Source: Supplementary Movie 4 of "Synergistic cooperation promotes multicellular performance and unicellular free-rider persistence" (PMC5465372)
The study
The authors evolved the budding yeast Kluyveromyces lactis in the lab, daily selecting cells that sank fastest in a still tube. They study multicellular 'snowflake' clusters, in which daughter cells stay attached after division, and how these settle.

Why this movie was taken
It shows evolved K. lactis snowflakes settling in a dense culture (YPD growth medium) in a vertical glass chamber under a video microscope; the paper also films sparse cultures and snowflakes of another yeast, Saccharomyces cerevisiae. The exact strain is not given in the caption. Single panel. Only about 5% of the culture is stained (safranin) and visible; the rest is present but unseen. Video was inverted and background-subtracted, so stained material is bright on black. Coloured lines are TrackMate tracks: position within ±0.5 s, colour for average relative velocity (no colour key in the frames). Field about 2.2 x 1.6 mm; playback 2x actual speed; recorded at 0.05 s per frame. No clock or scale bar.

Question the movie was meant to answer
How do individual snowflake clusters move as they settle in a dense culture, and does their motion relate to that of their neighbours?

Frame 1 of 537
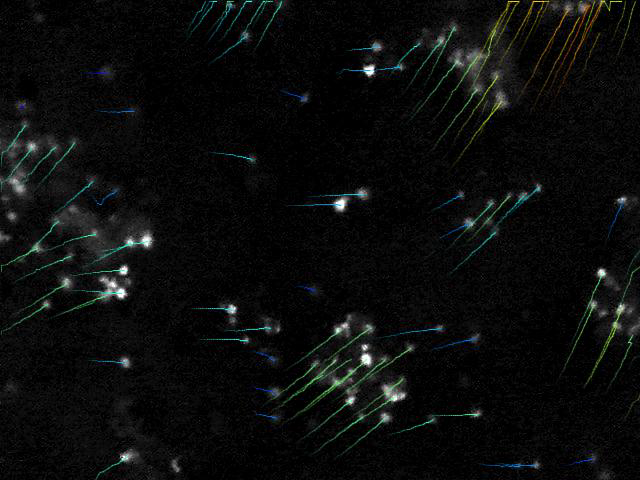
Each moving body here is probably a snowflake cluster, or a stained part of one: a group of yeast cells whose daughters stayed attached after budding. Yeast do not swim, so gravity pulls these clusters down because they are denser than the medium, while viscous drag resists. A larger compact body generally sinks faster because its weight grows faster than its drag, which is why selection for rapid sinking can favour clusters. In a dense culture, clusters may also interact through the fluid they displace or by direct adhesion: K. lactis snowflakes are known to flocculate in YPD (PMC13630254). The experiment asks whether each cluster settles independently or moves with its neighbours.

Settling is already under way and uneven. The spots sit at the upper ends of most of the long tracks, so those lines mainly show motion still to come. Groups of neighbouring clusters descend along nearly parallel paths at similar speeds, while many isolated clusters between them travel mostly sideways and a few drift slightly upward. The shared sideways component suggests a background flow, and the slight rises may be return flow around sinking groups. The dark gaps are not empty, since about 95% of the culture is unstained. Parallel motion could mean that clusters are stuck together or that a local current carries them; one frame cannot separate these.

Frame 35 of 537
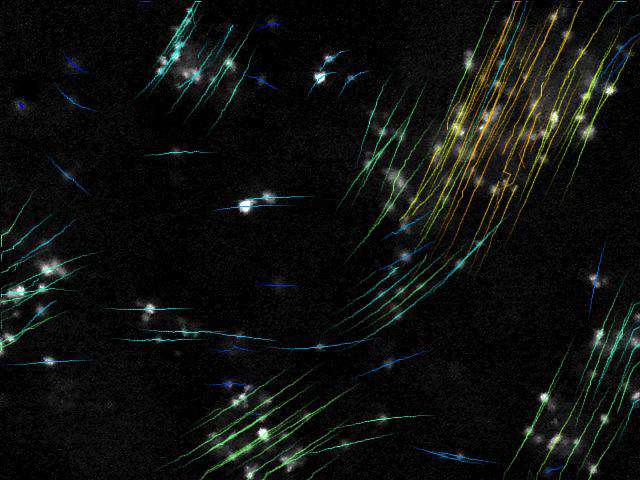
Over about 2 s, allowing for recorded frames missing from the movie, a large crowd of snowflake clusters sinks into view as a plume, its members descending along nearly parallel paths. Clusters near its centre fall fastest, roughly 0.35 mm/s including sideways drift, and gain on slower neighbours along the plume's left flank, at about 0.2-0.26. That internal shear argues against one rigid, glued mass. It fits clusters that drag fluid down together, so those deep in the crowd, unseen unstained ones included, meet less opposing flow. Smaller bonded clumps within it remain possible.

The plume is also closing on a slower, sparser group below it. Meanwhile an isolated bright pair moves sideways by about 0.3 mm with almost no descent, and several dim clusters above the left-hand group drift upward, probably in return flow. A cluster's speed therefore seems to depend strongly on its surroundings, although its own size is not resolved here. The background flow I proposed earlier cannot be uniform: one cluster near the upper left barely moves.

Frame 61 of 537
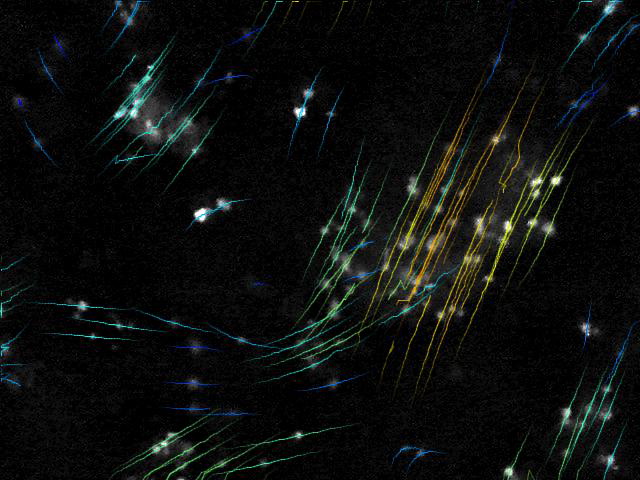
The sinking plume now looks like one part of a circulating flow: it pushes medium, and the snowflake clusters in it, out of its way. Clusters just ahead of the front veer aside, run nearly horizontally, then rise slightly as they move away, tracing one continuous bend. Part of the sideways motion I attributed to background flow is therefore probably displaced fluid, though the plume itself still drifts.

Over these 1.3 s the plume's core holds a steady speed near 0.36 mm/s, while its right flank moves at about 0.28 and its left at about 0.22. This shear on both sides strengthens the case for fluid coupling over one glued mass. The front also overtakes its nearest forerunners, whereas a lone cluster to its right sinks at only about 0.13 mm/s.

Elsewhere, a small bright group above the plume's left side turns from slanting to steep descent, presumably because the local current has changed: yeast cannot steer.

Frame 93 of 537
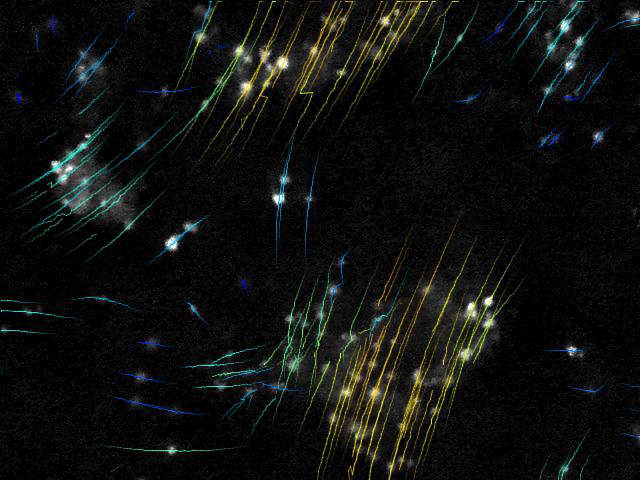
A second sinking plume of snowflake clusters enters from above, so collective descent is not a one-off. Its brightest clusters fall at about 0.36 mm/s, matching the first plume's core, which holds its speed as its leading edge reaches the bottom of the field. Dense cultures probably break up into such streams because a locally crowded, heavier region drags its fluid down with it.

Clusters outside the plumes change course as these pass. To the right of the first, the lone cluster stops descending and slides toward the plume, as if upward return flow cancels its weight while fluid is drawn in behind the crowd. Below and to the left, another travels almost horizontally at about 0.27 mm/s, which gravity alone cannot cause. The hazy left-hand group swings sideways as the new plume approaches, probably pushed by displaced medium. At the first plume's rear left, two slow clusters are overtaken, perhaps because they lie at another depth.

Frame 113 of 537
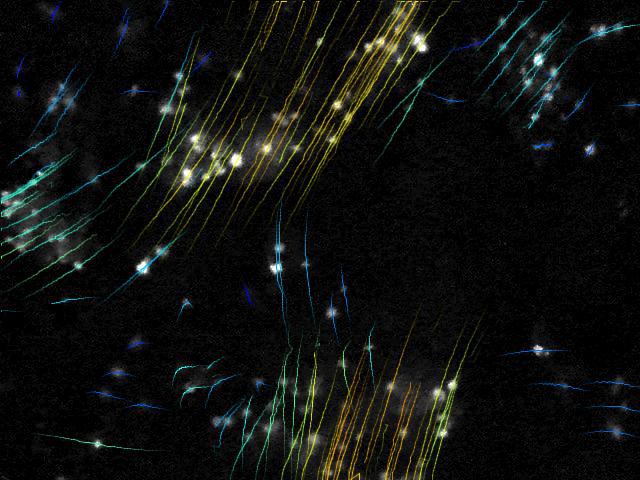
The second plume of snowflake clusters is now displacing medium as the first did. Its leading bright clusters fall together at about 0.36-0.37 mm/s, while its left edge lags near 0.27, the same fast-core, slow-margin pattern. Behind this broad front, clusters follow in a narrower stream, suggesting that crowded, heavier fluid is arriving as a head and tail.

Clusters ahead respond before the front reaches them. A small cluster to the left that had been rising halts and turns downward, and neighbours swept sideways by the first plume now hook downward too. Probably the second plume's push is overtaking the fading return flow. The hazy left group is carried out sideways, and the plume closes on a bright pair moving at only 0.13 mm/s.

A trio between the plumes sinks at roughly 0.24 mm/s, probably helped by the first plume's wake. To the right, several clusters slide toward that departing plume without sinking, supporting inflow behind it rather than motion peculiar to one cluster.

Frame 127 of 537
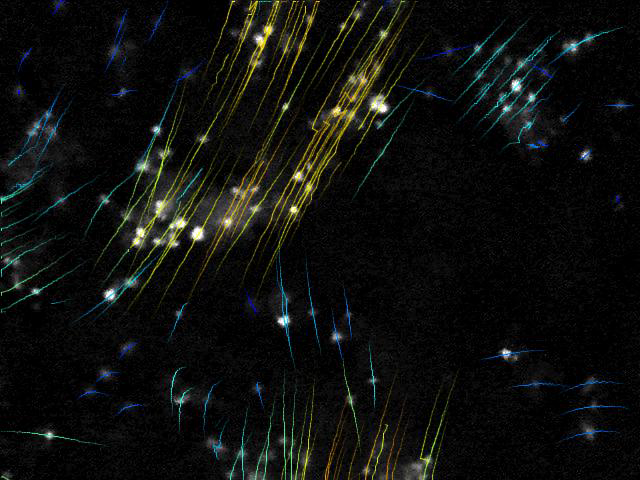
The second plume keeps falling as a coupled stream, and its right margin shows how sharply a snowflake cluster's speed depends on place. Over about 0.85 s clusters in the plume's head move at about 0.34 mm/s including drift, a bright pair at the right edge at 0.30 and a dimmer cluster beside it at 0.21. Less than 0.2 mm farther out, another rises slightly while sliding toward the plume. That gradient fits medium dragged down in the crowd and returning beside it. The bright pair lags many dimmer clusters, so surroundings probably outweigh individual size, although brightness is a poor measure of size.

Ahead, the slow pair speeds up from about 0.14 to 0.18 mm/s, both down and outward, as the front halves the gap to about 0.2 mm; displaced medium probably pushes it. The small cluster that had just turned downward now descends more steeply, as do hooked neighbours near the departing first plume, consistent with growing downward push.

A second bright group now follows on the left, so the tail is broader than the single narrow stream I described.

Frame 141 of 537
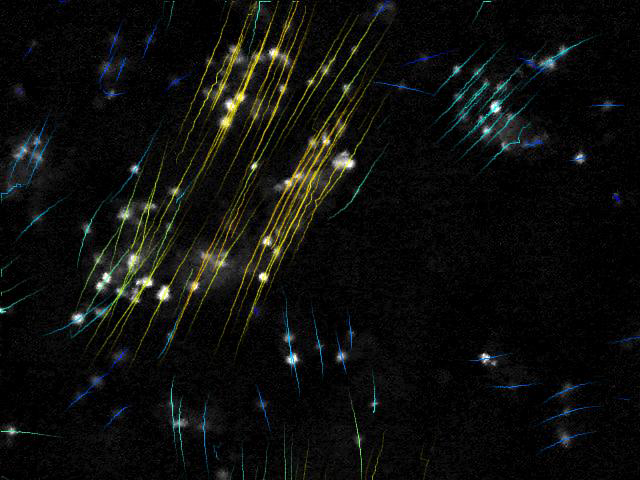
The second plume's core still carries its snowflake clusters at about 0.33 mm/s, and the brighter group in its tail matches that speed. Such lockstep between separate groups fits one shared downward stream. Bright clusters at the head's left lag at roughly 0.26-0.28, so the front's right side is catching up in depth.

The slow pair ahead of that left side is nearly overtaken. It moves sideways at least as fast as it sinks, presumably shouldered out by displaced medium. Below the front's right side, a bright cluster sinks at about 0.18 mm/s and veers away from the plume, while a neighbour 0.2 mm farther out sinks at only 0.10. The approaching front probably contributes to this gradient, though the first plume's fading wake may too.

At the upper right, a smaller, looser group descends together at only about 0.14 mm/s, while a bright cluster beside it barely moves. Perhaps it carries less excess weight, but unstained neighbours hide its true crowding.

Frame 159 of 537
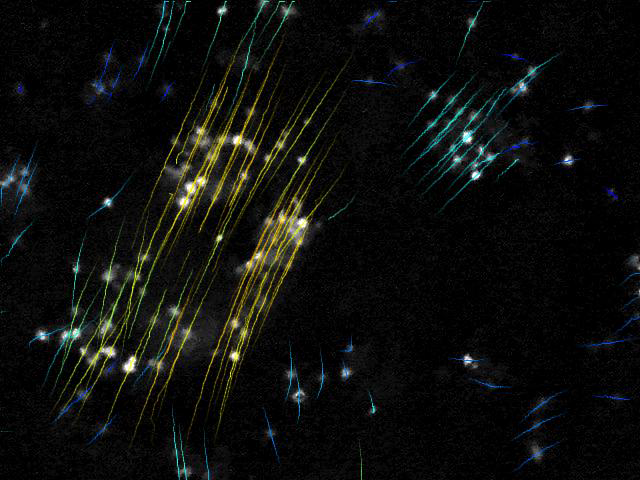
The second plume still moves as a coupled stream, but its head slows, mainly on the left. Over about 0.95 s a bright leader on the left drops from about 0.31 to 0.26 mm/s and the foremost cluster on the right from 0.32 to 0.29, while clusters just behind it and the bright tail group hold 0.32-0.33. Faster core clusters have drawn level with the left side, so the front is flatter. Probably the head spends momentum on nothing at this small scale, but must push slower medium aside: at its left edge a bright cluster now moves nearly twice as far sideways as down.

Clusters beside the path slow as the front approaches. The bright one falls from about 0.18 to 0.13 mm/s, its outer neighbour to about 0.05, and another nearly stops. Return flow around the head would explain this; their earlier descent now looks more like the first plume's fading wake than this front's push, as I suggested.

The front also passes a nearly stationary cluster without visibly dragging it, so that cluster probably lies at another depth. The loose upper-right group keeps its 0.14-0.15 mm/s.

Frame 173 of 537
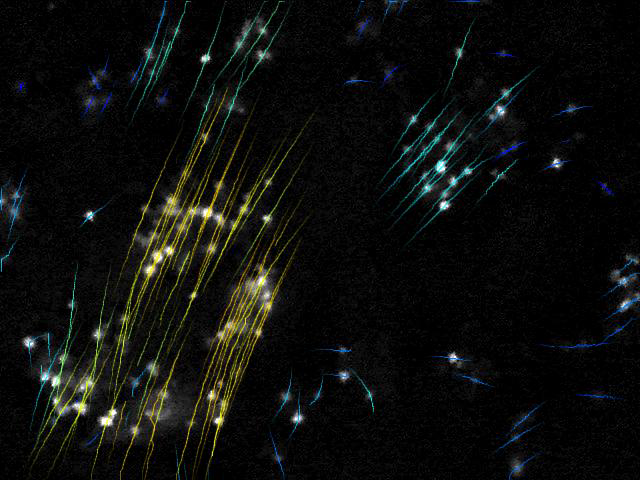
The second plume is now being compressed from behind on its left: its tail still falls fast and closes on the head. Over about 0.8 s, snowflake clusters in the tail's core move at about 0.33-0.34 mm/s, the head's right side at 0.29-0.32 and its left at 0.25. Both tail and head carry denser medium down, but the tail follows in fluid already sinking, while the head must push slower fluid aside, which probably explains the difference. The slowing I reported has not continued on the head's right side.

An arc of bright clusters in the tail keeps its arrangement almost exactly, so these are probably bonded into one floc, though a shared current could hold them together briefly. Clusters entering behind them move at only 0.2 mm/s, so the stream is stretching at its rear.

Outside, two clusters right of the head have stopped sinking, consistent with return flow there. The loose upper-right group repeats the plume pattern more weakly: its middle moves at about 0.18 mm/s including drift, its edges at 0.14, and a bright cluster beside it barely moves.

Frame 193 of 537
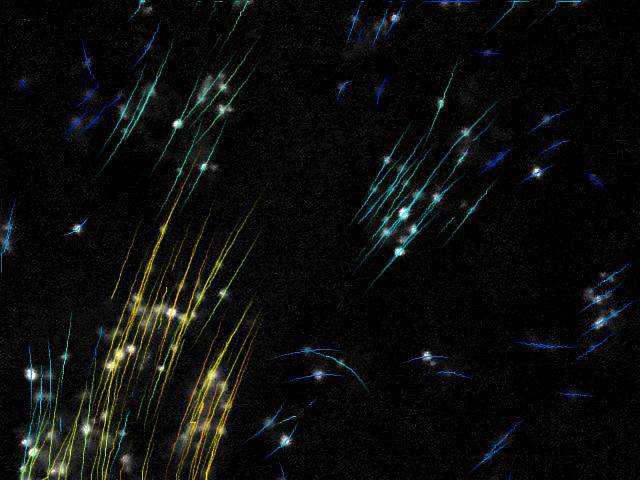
The plume now looks less like one fast core with slow edges. Its arc of bright snowflake clusters and the stream to its right both fall at about 0.33 mm/s, but a small cluster between them manages only 0.24 and the arc gains on it. The unseen clusters may therefore be crowded unevenly, forming separate fast lanes, or this cluster may lie at another depth. The arc's right-hand neighbour also falls behind, at 0.27, whereas the arc and the pair ahead of it keep their spacing and turn slightly together, as one bonded floc would; a shared current is the alternative.

The rear group keeps its 0.21-0.22 mm/s, and its vertical gap to the fast tail doubles to about 0.2 mm, confirming stretching. With the head leaving the field, continued compression there cannot be tested.

Right of the plume, two clusters slide toward it without sinking and another rises along an arc, as expected from return flow and inflow. The loose upper-right group speeds up slightly: its leading cluster reaches 0.20 mm/s, its upper-left edge 0.16, and a bright neighbour outside only 0.07.

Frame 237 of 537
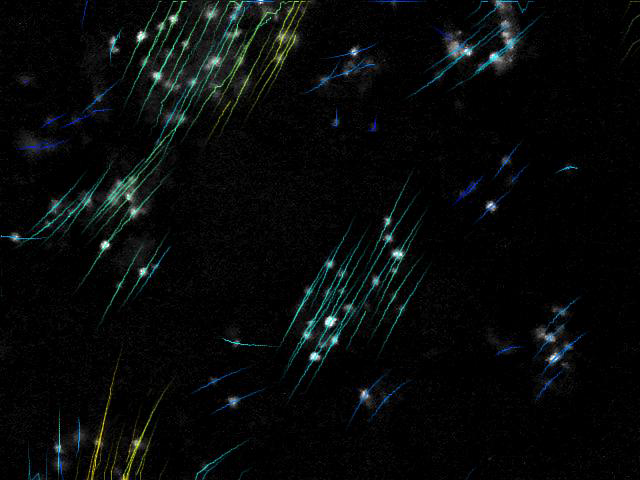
The culture keeps shedding new streams: as the second plume leaves below, a third crowd of snowflake clusters enters behind it, apparently faster on its right side than its left. What I called the second plume's rear group now acts as a separate sinking unit. It holds about 0.2 mm/s while the last stragglers of the fast tail leave at about 0.33, so the vertical gap widens from 0.2 to roughly 0.6 mm. It also displaces medium itself: an isolated cluster ahead of its left edge accelerates sideways from about 0.05 to 0.12 mm/s without sinking further.

The loose right-hand group is maturing into a plume. Its brightest cluster's downward speed rises from about 0.15 to 0.17 mm/s, and rear members gain slightly on the leaders. Below it, a cluster that had slid sideways, barely sinking, now descends at about 0.1 mm/s, probably pushed by the oncoming front as the earlier plume's inflow fades. One cluster's speed thus changes severalfold within two or three seconds, too fast for growth, supporting local flow as the cause.

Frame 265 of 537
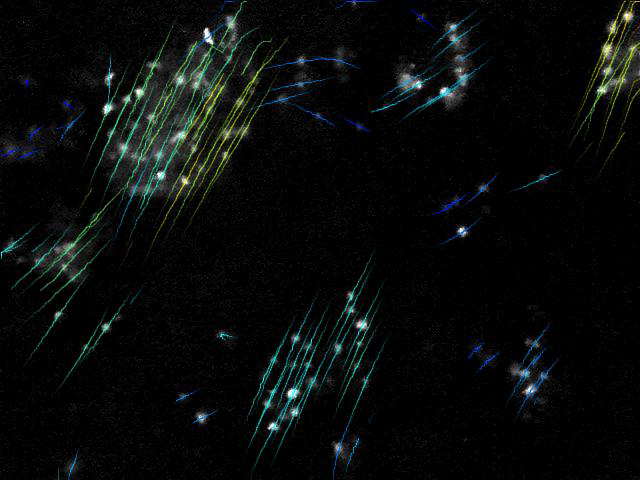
The third plume behaves less like one shearing stream than like two bodies sliding past each other. Snowflake clusters in its right lane move at about 0.26 mm/s, while the hazy mass and left side travel at only 0.19, with hardly any cluster between those speeds. Two bright clusters of the fast lane overtake the haze. Within the slower mass the clusters keep their arrangement almost exactly over 0.3 mm, so they are probably bonded into a large floc, and the fast lane may pass it at another depth.

Its approach probably deflects the group ahead. That group's rear clusters now move sideways about as fast as they sink, while its bright leader still descends steeply.

The central plume holds about 0.2 mm/s almost without rearrangement. A lone cluster once swept sideways ahead of its left edge stalls as the plume comes alongside, as expected where outward push gives way to return flow. Clusters to the right of the third plume slide toward it, one at 0.13 mm/s, and another rises slightly: inflow again.

A further fast stream enters at the far right, and a cluster ahead of it accelerates sideways, so the cycle of displacement repeats.

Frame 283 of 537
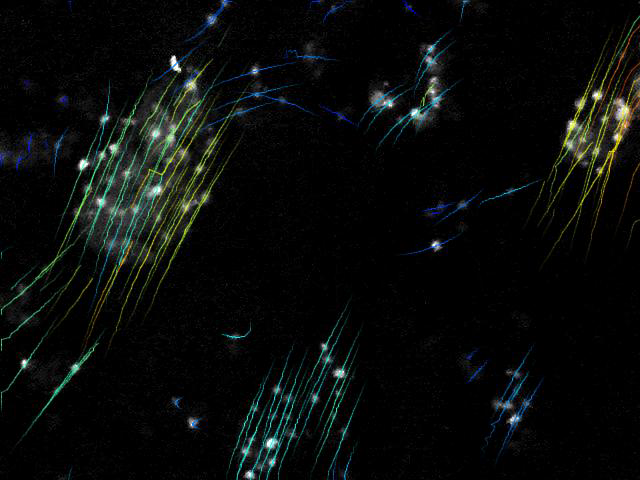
The third plume continues to draw fluid and snowflake clusters in behind it. Clusters off its rear right, which sinking alone would not carry sideways, slide toward it at about 0.15 mm/s, a little faster than the 0.13 measured before. One farther out rises slightly as it approaches, so they are probably in return flow curving into the wake.

The plume itself holds its pace, about 0.26 mm/s in the right lane and 0.19-0.20 in the haze and left edge, so the two parts still slide past each other. The two bright clusters that overtook the haze fade as they reach the front, probably leaving the focal plane, which suggests the front spreads in depth. A straggler at the rear left falls behind at 0.14 mm/s.

Behind the central plume's left edge, a lone cluster drifts back toward its wake, while two others alongside nearly stall. The far-right stream falls at about 0.27 mm/s, and a cluster ahead slides mainly sideways at 0.12, again displaced by a crowd.

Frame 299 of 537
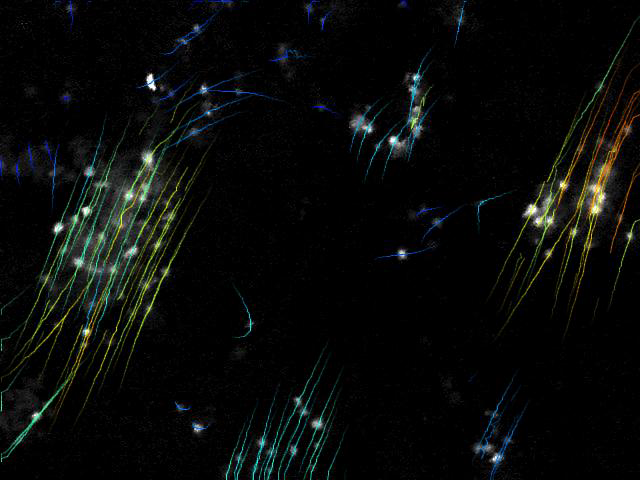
The third plume holds a steady fall while neighbouring snowflake clusters are drawn into its wake. Over about 1.15 s (more recorded frames are missing from this stretch, so motion looks faster than it is) its right lane keeps about 0.26 mm/s and its haze and left side 0.19-0.20, a steady difference. Only the rear-left straggler gains, from 0.14 to about 0.16, perhaps because the fluid around it is now sinking faster. Off the rear right, clusters slide in at 0.14-0.16 mm/s; the inner ones slope downward while an outer one still rises, consistent with return flow curling into the wake.

At the front, a cluster comes into sharp view and outruns the haze at about 0.27 mm/s. The fading I took as spreading in depth may therefore be clusters moving both into and out of focus.

The far-right stream holds about 0.28 mm/s on its left side, where its leading cluster veers outward, while clusters entering behind it fall at 0.31. By contrast, a loose group at the upper centre keeps its arrangement at only 0.10 mm/s, turning from slanting to steeper descent: bonding or a weak shared current could explain this.

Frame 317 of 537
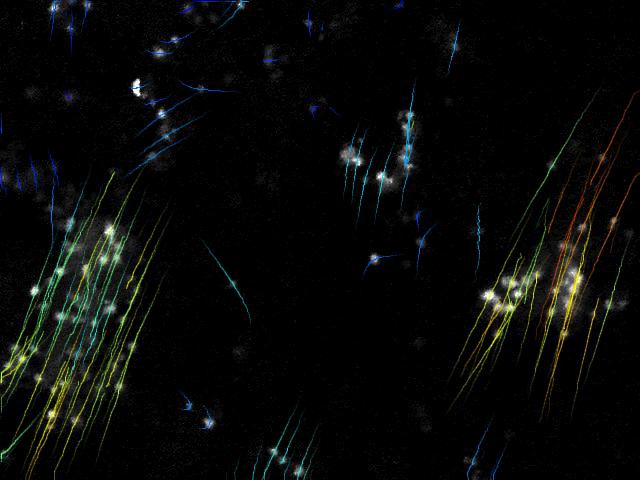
Return flow beside the third plume now shows at its clearest so far: about 0.3 mm off the right flank, a lone snowflake cluster climbs at roughly 0.13-0.14 mm/s while curving toward the plume. Because the cluster is probably denser than the medium, the fluid around it must be rising even faster, replacing what the crowd drags down. Behind the plume, the sideways-moving clusters still slope into the wake, now at about 0.14 mm/s as the plume draws away.

Both large plumes now close up from the rear. In the third, a bright rear cluster falls at 0.25 mm/s and gains on the haze's clusters, at 0.16-0.20. In the far-right stream, trailing clusters reach about 0.33 mm/s behind a bright right-hand mass at 0.26-0.28; the outer right margin manages only 0.22. Followers probably benefit from fluid already sinking, as in the second plume's tail.

The loose upper-centre group quickens slightly, to about 0.11 mm/s. Its right side also sinks a little faster than its left while spacings hardly change, so it turns as one body, as a bonded floc would. Two sideways-moving clusters below it bend downward, perhaps pushed by its approach.

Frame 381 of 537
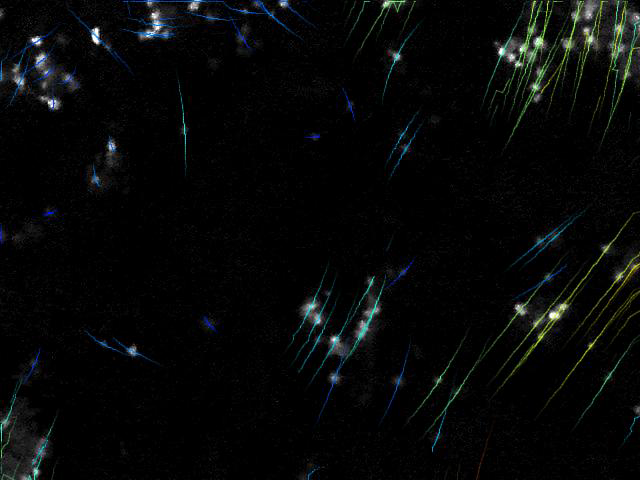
The third and far-right plumes leave below, and nearby snowflake clusters trace out the circulation they set up. Beside the third, a bright cluster first nearly stalls, then rises, then slides toward the wake at about 0.11 mm/s: return flow followed by inflow. The lone riser still climbs at roughly 0.14 mm/s, so upward flow persists between sinking groups. At the upper left, even the brightest cluster begins rising while a hazy group beside it sinks at only 0.05-0.1.

In the far-right stream, a follower at about 0.34 mm/s keeps gaining on the front at 0.24-0.28. Another slows from 0.27 to 0.18 once the crowd departs, as a fading wake predicts.

The upper-centre group quickens from 0.11 to 0.15 mm/s, and two clusters ahead accelerate to about 0.14, supporting the push I suggested. Its right side gains about 0.05 mm on its left; for the first half of this stretch the group turns with almost no change in spacing, which favours a bonded mass, whereas shear would also distort it.

Behind the departing right stream, another group falls obliquely at 0.24-0.25 mm/s, probably drawn toward the wake, and a new plume enters above.

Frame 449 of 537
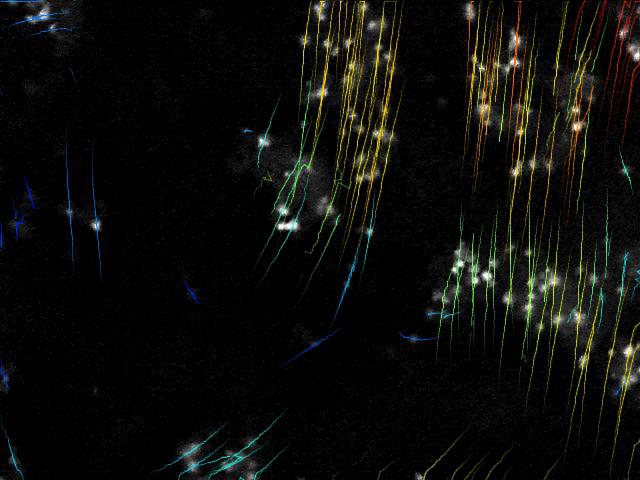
Two new streams of snowflake clusters now dominate the field, and the fluid between them carries other clusters upward. In the right plume, a broad front holds about 0.18-0.24 mm/s while followers quicken from roughly 0.25 to 0.29, closing their gap from about 0.45 to 0.36 mm. The centre stream repeats this: its right lane falls at about 0.27 mm/s, gaining on a bright left front at 0.21. Followers again probably benefit from fluid already sinking. The right front also turns from slanting to nearly vertical as the earlier stream departs, so its slant was probably imposed by that wake.

Return flow strengthens on the left. The lone riser reaches about 0.2 mm/s before leaving view, and two clusters, one of them seen sliding toward the third plume's wake, turn upward and climb at 0.22.

Below, the former upper-centre group sinks at about 0.09 mm/s, down from 0.14, but moves sideways correspondingly faster, so it is turned aside rather than slowed. A pair beside the right front almost stalls, and a neighbour slides away without sinking, consistent with displaced medium.

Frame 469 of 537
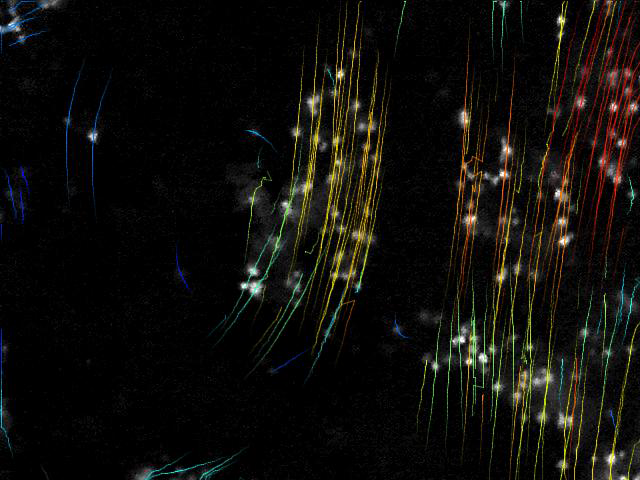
Return flow now rises about as fast as some crowds sink. On the left, the two climbing snowflake clusters reach roughly 0.26 mm/s, up from about 0.22, and their paths begin to bend toward the centre stream, probably because fluid is being drawn in behind it. Denser clusters can climb this fast only if the medium around them rises faster still. Beside the right front, the cluster that had slid away without sinking now begins to turn upward, passing from displacement into return flow.

Both streams keep closing up. On the right, the front quickens to 0.24-0.28 mm/s and followers to 0.31-0.33, narrowing the gap to about 0.28 mm. A newer crowd at the far right falls at roughly 0.36-0.40, passing a cluster moving below 0.1 that is probably at another depth. In the centre, the fast lane descends at about 0.30 and draws almost level with the bright left front, which sinks at only 0.16 as it veers outward. Yet the right-hand followers hold their mutual spacing closely. Speeds differ mainly between groups, as if bonded flocs were carried in a shared, unevenly crowded flow.

